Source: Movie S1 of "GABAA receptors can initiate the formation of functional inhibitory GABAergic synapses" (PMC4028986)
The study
The authors grow GABAergic medium spiny neurones from embryonic rat basal ganglia together with human HEK293 cells that stably express α1/β2/γ2 GABA-A receptors. They test whether these receptors on a non-neuronal cell influence its contacts with inhibitory axons, using immunolabelling, electron microscopy, electrophysiology and live imaging.

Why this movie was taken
It is the live-imaging part of the work, following neurones and receptor-expressing HEK293 cells over time. Neurones were transfected with EGFP (green, fills the cell) at 7 days in vitro, so only transfected neurones are visible. HEK293 cells carrying the receptors were transfected with pCherry (red, fills the cell) and added at 12-13 days in vitro. Neither colour marks synapses or receptors. Filming on a confocal microscope (x20 objective) began 24 h later, one image per minute for 120 min. Single panel; no scale bar or clock is visible in the frames supplied.

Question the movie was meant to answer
How do the green neuronal processes and the red HEK293 cells behave relative to each other over two hours, and what happens at places where they meet?

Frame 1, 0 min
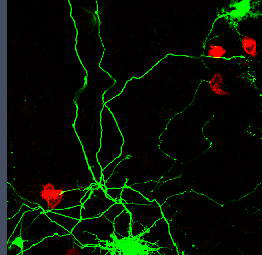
This co-culture brings inhibitory medium spiny neurones together with HEK293 cells that would not normally be their targets. In the striatum these neurones send out thin axons whose boutons release GABA onto GABA-A receptors clustered in the membrane of a partner neurone. Here the HEK293 cells carry α1/β2/γ2 receptors but lack most of a neurone's postsynaptic machinery, so the experiment asks whether the receptors help axons make and keep contacts. EGFP and pCherry fill the cells and report shape and position only.

After about a day together, the neurones already have an extensive arbor. A large cell body bristles with short processes, while long neurites run past it, cross and bundle. The thinner, beaded ones are probably axons, though nothing here labels axonal identity. The HEK293 cells are compact and scattered, and several already meet neurites: one sits against a bright neurite that continues beyond it, a faint beaded process ends at the edge of another below it, and a third, on the far side of the arbor, overlaps a neurite tip. At this resolution, these could be adhesions, synapses or chance overlap. Unlabelled neurones may also touch these cells unseen. Whether the contacts persist as either partner moves will be more informative.

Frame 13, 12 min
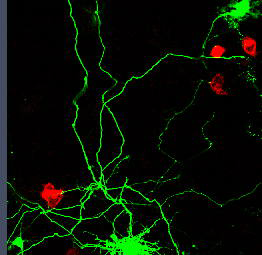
The HEK293 cell resting on the bright neurite pulls in its irregular edges and rounds up within the first 4 min, losing about a fifth of its projected area. It then stays nearly round until a slight corner forms on one upper flank at 11 to 12 min. Contraction of its actomyosin cortex, with loss of grip on the substrate, is the probable cause. HEK293 cells round this way before mitosis, but stress or simple retraction would look the same, and pCherry does not show chromosomes. Its lower edge stays against the neurite, which does not withdraw, so this contact survives a change in cell shape.

At the HEK293 cell below, the faint beaded process still points to the same place. A small spot of EGFP remains at the cell's edge while the stretch leading to it thins until it is barely visible. The spot may be a bouton or tip held by adhesion, with a link too thin to detect or slightly out of focus; I would not call it detachment yet. The contact across the arbor also persists, and the main neurites hold their courses.

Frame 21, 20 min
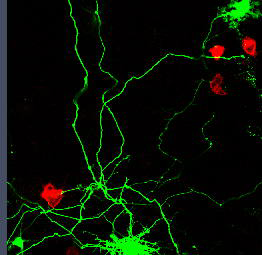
The rounded HEK293 cell has not settled into a smooth sphere. It pushes out a short point on its side at 13 to 15 min and draws it back by 16 to 17 min, then forms corners on both flanks by 20 min. From about 15 min a small pCherry-filled bump also shows on the far side of the neurite, and it is still there at 20 min, so the contact side remodels too. In projection the bump could lie over or under the neurite. Such brief protrusions probably reflect a still-active cortex, either blebbing or actin-driven attempts to re-spread. They make a steady mitotic round-up less convincing, without excluding it. The cell keeps its place on the neurite throughout.

The HEK293 cell below appears to be losing its contact. The EGFP spot at its edge persists to about 15 min, weakens by 16 to 17 min and is no longer evident at 20 min, while the beaded process stops just short with its path unchanged. The terminal piece may have been withdrawn or shed, but other faint processes also dim, so a focus shift could hide a surviving link. The contact across the arbor holds.

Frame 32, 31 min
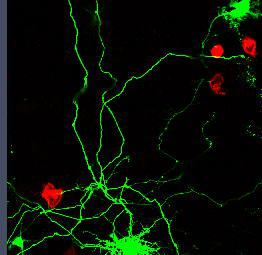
The faint process and the lower HEK293 cell probably never separated. A small EGFP spot is visible again at the cell's near edge from about 26 min and is still there at 31 min, in line with the end of the beaded process and at the place where it faded earlier. This weakens my earlier reading that the contact was being lost: a terminal dipping in and out of focus explains it better, although a brief retraction and re-contact is possible. Meanwhile the HEK293 cell's outline shifts and its trailing tail persists, so the link survives modest remodelling of its partner. Whether it is a synapse remains unknown.

The HEK293 cell on the bright neurite withdraws the bump beyond the neurite by 23 to 24 min and loses its corners. It extends a blunt point sideways, clearest at 26 to 28 min, then draws it back and is nearly spherical by 31 min. This second cycle of protrusion and retraction suggests a contractile cortex that keeps failing to re-spread. No division is visible, and its base remains on the neurite. The contact across the arbor also holds.

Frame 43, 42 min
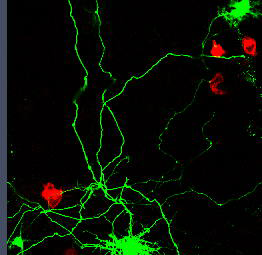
The HEK293 cell on the bright neurite leaves its near-spherical state again and remodels its free surface while its base stays put. A blunt knob appears on its upper flank by 33 min, stands at the top at 35 to 36 min and shrinks by 38 min. By 40 to 42 min a narrower point rises from the top and another projects sideways. The knob could be a pressure-driven bleb and the later points actin-based attempts to spread, but pCherry cannot separate these. Such irregular activity, with no cleavage furrow some 36 min after rounding, further weakens the mitosis idea. Because the neurite neither bends nor slides, adhesion there probably resists the forces this cell generates.

The lower HEK293 cell opens from a near-ring into a crescent, yet the EGFP spot stays or recurs at its near edge, clear again at 40 to 42 min. That supports a retained terminal whose faint link varies with focus. The contact across the arbor also holds.

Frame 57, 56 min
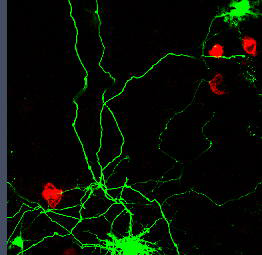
The HEK293 cell on the bright neurite goes through another cycle of protrusion and retraction without re-spreading. By 44 min its tall point has shortened to small projections, and at 49 to 51 min a single point tops a narrower, teardrop-shaped body. This gives way to a blunt, cornered top at 54 min and a compact dome at 56 min. Each protrusion lasts only minutes, so the cortex probably keeps pushing outward without forming a lasting new adhesion on that side. The base never leaves the neurite, which keeps its course, suggesting that this is where the cell's grip is most stable.

The lower HEK293 cell keeps its crescent form, and the EGFP spot stays at its near edge throughout. The short stretch joining it to the beaded process is now traceable in several frames, strengthening the case for a continuous, retained terminal. The contact across the arbor also holds. Persistence fits adhesion, but cannot show whether any contact releases GABA.

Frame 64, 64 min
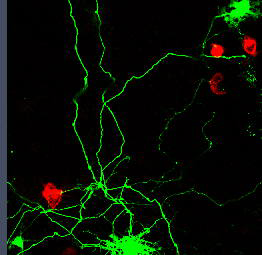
The HEK293 cell on the bright neurite briefly widens and then contracts again. At 57 min it pushes a short foot sideways, low on its flank and close to the neurite, and at 58 min it is broad with corners on both sides. By 61 to 62 min these are gone and a small point tops a rounder body; at 64 min that point has become a low corner on one upper flank. The low foot could be an attempt to spread along the neurite, but it is lost within minutes, so the cell probably cannot stabilise new adhesion beyond its existing base, which still holds.

At the lower HEK293 cell, the EGFP spot stays at the crescent's near edge but is dimmer from about 59 min, and from about 61 min the link to the beaded process breaks into a gap. Other thin processes dim too, including one descending past the bright neurite toward this cell, so focus or bleaching is likelier than severing; the continuity I favoured earlier remains unproven. The contact across the arbor persists, with no neurite visibly withdrawing.

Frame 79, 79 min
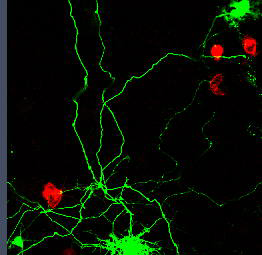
The HEK293 cell on the bright neurite again remodels its contact side. Its upper projection is gone by 67 min, leaving it close to spherical. From about 68 min a small pCherry-filled bump shows beyond the neurite, as it did around 20 min; it is larger this time and still near its largest at 79 min, while a short point comes and goes on one flank. The bump could be a bleb or an attempt to extend over or under the neurite; a projected view cannot tell which. The neurite stays under the cell, but by 79 min the faint stretch just before the contact has sagged slightly, by about a tenth of the cell's width, while more distant neurites hold still. Pull from the moving cell is one possible cause; tilt or focus of this thin stretch is another.

At the lower HEK293 cell, the gap seen at 64 min closes by 79 min: the beaded process again curves up to the near edge, as the crescent narrows and tilts without leaving its place. That favours a retained process over severing, although regrowth across the gap is possible. The terminal spot varies, strong at 67 to 70 and 74 to 75 min and less distinct at 79 min. Across the arbor, the neurite tip stays against its HEK293 cell.

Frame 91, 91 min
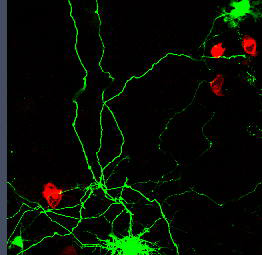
The HEK293 cell on the bright neurite keeps probing without re-spreading, and now withdraws from the far side of the contact. It pushes points from its top and flank at 81 to 83 min, then a thin sideways spike that is longest around 85 to 87 min and shorter by 89 min. The bump beyond the neurite stands out again at 83 min, shrinks, and is gone by 89 to 91 min, leaving a flattened base along the neurite. The spike's slenderness suggests actin-driven extension more than a bleb, though pCherry cannot confirm this.

The lower HEK293 cell fills in its hollow side between 89 and 91 min, becoming a compact wedge. The EGFP spot stays on its near edge as that edge shifts slightly away from the incoming process, and the process reaches it in most frames. A spot that follows its partner strengthens the case for a retained, probably adhesive terminal. The faint process that has run from the crossing beside the bright neurite toward this cell since 0 min ends in a clear bead, still well short of the cell. Whether it belongs to the upper neurone or branches from the bright neurite is unclear. The contact across the arbor holds.

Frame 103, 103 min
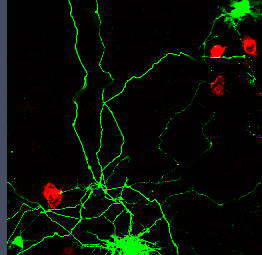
The HEK293 cell on the bright neurite switches the side from which it probes but still does not re-spread. The point on one upper flank at 91 to 93 min is gone by 95 min, when the cell is nearly spherical. A small corner then rises on the opposite flank at 97 to 99 min, before a longer point returns on the original side at 101 to 103 min. This alternation suggests a cortex with no stable front. The base stays flattened on the neurite, and there is still no cleavage.

The neurite itself now changes shape on its way to this contact. By 103 min it bows up into a kink, about a seventh of the cell's width above its earlier course, before sagging toward the cell, while distant neurites hold still. Local tension, slackening or remodelling of the neurite could do this; the movie does not show which.

The lower HEK293 cell remodels little, and the beaded process still reaches its near edge, although the terminal spot is fainter at 103 min. The bead ending the descending process brightens and moves toward this cell, so slow extension is now likelier than focus alone. A dotted process from the upper neurone still reaches the HEK293 cell beside the bright neurite's tip, as at 0 min. The contact across the arbor holds.

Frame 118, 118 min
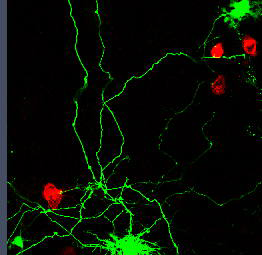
The bright neurite seems to respond at its contact. From about 110 min it shows a short EGFP spur rising from the shaft against the base of the HEK293 cell, at a place that was smooth before, and the spur is still there at 118 min. A new varicosity, a small side-branch or a pull by the cell could make it; EGFP cannot show whether it holds vesicles. The cell stays anchored. Its side point is gone by 105 min, when a thin foot shows beyond the neurite, and by 108 min several points stand on its top and flank. From about 110 min these give way to one slanted upper peak, which lasts to 118 min. Almost two hours after rounding it has not divided, so mitosis is unlikely.

The lower HEK293 cell keeps a faint EGFP spot at its near edge, nearly lost at 110 to 111 min, and the link to the beaded process shows a gap again, as at 64 min. The bead of the descending process moves closer to this cell but has not clearly touched it.

Across the arbor, the HEK293 cell keeps its neurite tip and pushes its tapered lower end onto a second neurite from about 110 min, so EGFP and pCherry overlap where they had been side by side. These contacts are durable and may be growing, but receptor dependence and synaptic function need controls and recordings.

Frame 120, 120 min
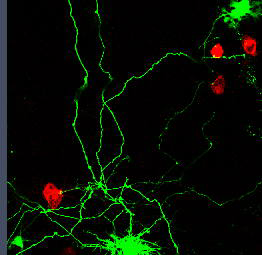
In the last two minutes the contacts hold while the HEK293 cells make only small shape changes. The cell on the bright neurite draws in its slanted peak, passing through a more central point at 119 min to a rounder body with a small tip at 120 min. Its base stays on the neurite, and the short EGFP spur still rises against it, now about 10 min old, so this is more than a flicker. A stable adhesion probably outlasts a restless cortex.

At the lower HEK293 cell, the EGFP spot stays at the near edge, still separated by a short gap from the beaded process. The bead of the descending process remains just short of this cell, so a second contact there is unproven.

The HEK293 cell across the arbor keeps its neurite tip, where EGFP and pCherry overlap, and its tapered lower end stays on the second neurite. The movie shows contacts lasting alongside HEK293 motility; it does not show whether they are synapses or whether the receptors stabilise them.

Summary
Medium spiny neurones send out axons that normally release GABA onto a partner neurone's receptors. Here HEK293 cells supply those receptors, and the fill markers show where the two cell types meet.

The arbor was already established at 0 min, and its major branches were largely stable over 120 min. The HEK293 cells moved their edges more than they travelled. The one on the bright neurite rounded within about 4 min, then repeatedly extended and retracted knobs, points and spikes without re-spreading or dividing. Twice, at 15 to 23 and 68 to 88 min, it also pushed a bump beyond the neurite, yet its base stayed there, probably held by adhesion. The neurite's approach kinked between about 79 and 103 min, and from about 110 min a short EGFP spur rose against the cell's base. The lower cell changed from a ring to a crescent (by about 42 min) and then a filled wedge (by 91 min). Its terminal spot faded around 20 min, returned by 26 min, followed the cell's edge as it shifted and remained at 120 min. Across the arbor, a third cell kept its neurite tip and pushed its lower end onto another neurite from about 110 min. A fourth, near the bright neurite's tip, was reached by a dotted process throughout. Contacts therefore mostly outlasted changes in HEK293 shape.

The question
The movie answers this partly. Neurites largely hold their positions while HEK293 cells remodel, and three contacts present at 0 min are still evident at 120 min. The lower contact is the least certain: its link is traceable at first and again around 79 to 90 min but broken around 61 to 75 min and after 109 min, so focus changes cannot be separated from brief retraction. Some contacts may also grow, since the spur and the third cell's overlap both appear late and persist. In related co-cultures, receptor-free HEK293 cells gained only a few sporadic terminals, whereas cells with α1/β2/γ2 receptors gained many (PMC4933154). Without synaptic markers, recordings or such controls, this movie cannot show synapses or that receptors stabilise contacts.

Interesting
The EGFP spur appears exactly where the neurite meets the HEK293 cell. It could be a new varicosity, a side-branch or membrane drawn out by the cell. I am fairly sure that it appears and lasts about 10 min, but not of its nature. A presynaptic vesicle marker, z-stacks and receptor-free HEK293 cells would test this.

The same neurite is already faint just before the contact at 0 min, so its apparent interruption there is not new. The later kink and sag are larger than any drift, each about a seventh of the cell's width. Pull from the cell or slackening of the neurite are possible; confidence in a cause is low. F-actin and adhesion markers would help.

A faint beaded process ends in a bead that moves toward the lower HEK293 cell by about half a cell width, mostly after 90 min, without clearly touching it. Slow axon extension is likely, with modest confidence. Longer filming would show whether contact follows.

The upper neurone's fringe becomes knobbier by about 60 min, with little change in labelled area, while the lower neurone keeps its fringe. Local dendritic remodelling, stress or focus could explain this; confidence is low. Z-stacks and viability dyes would distinguish them.

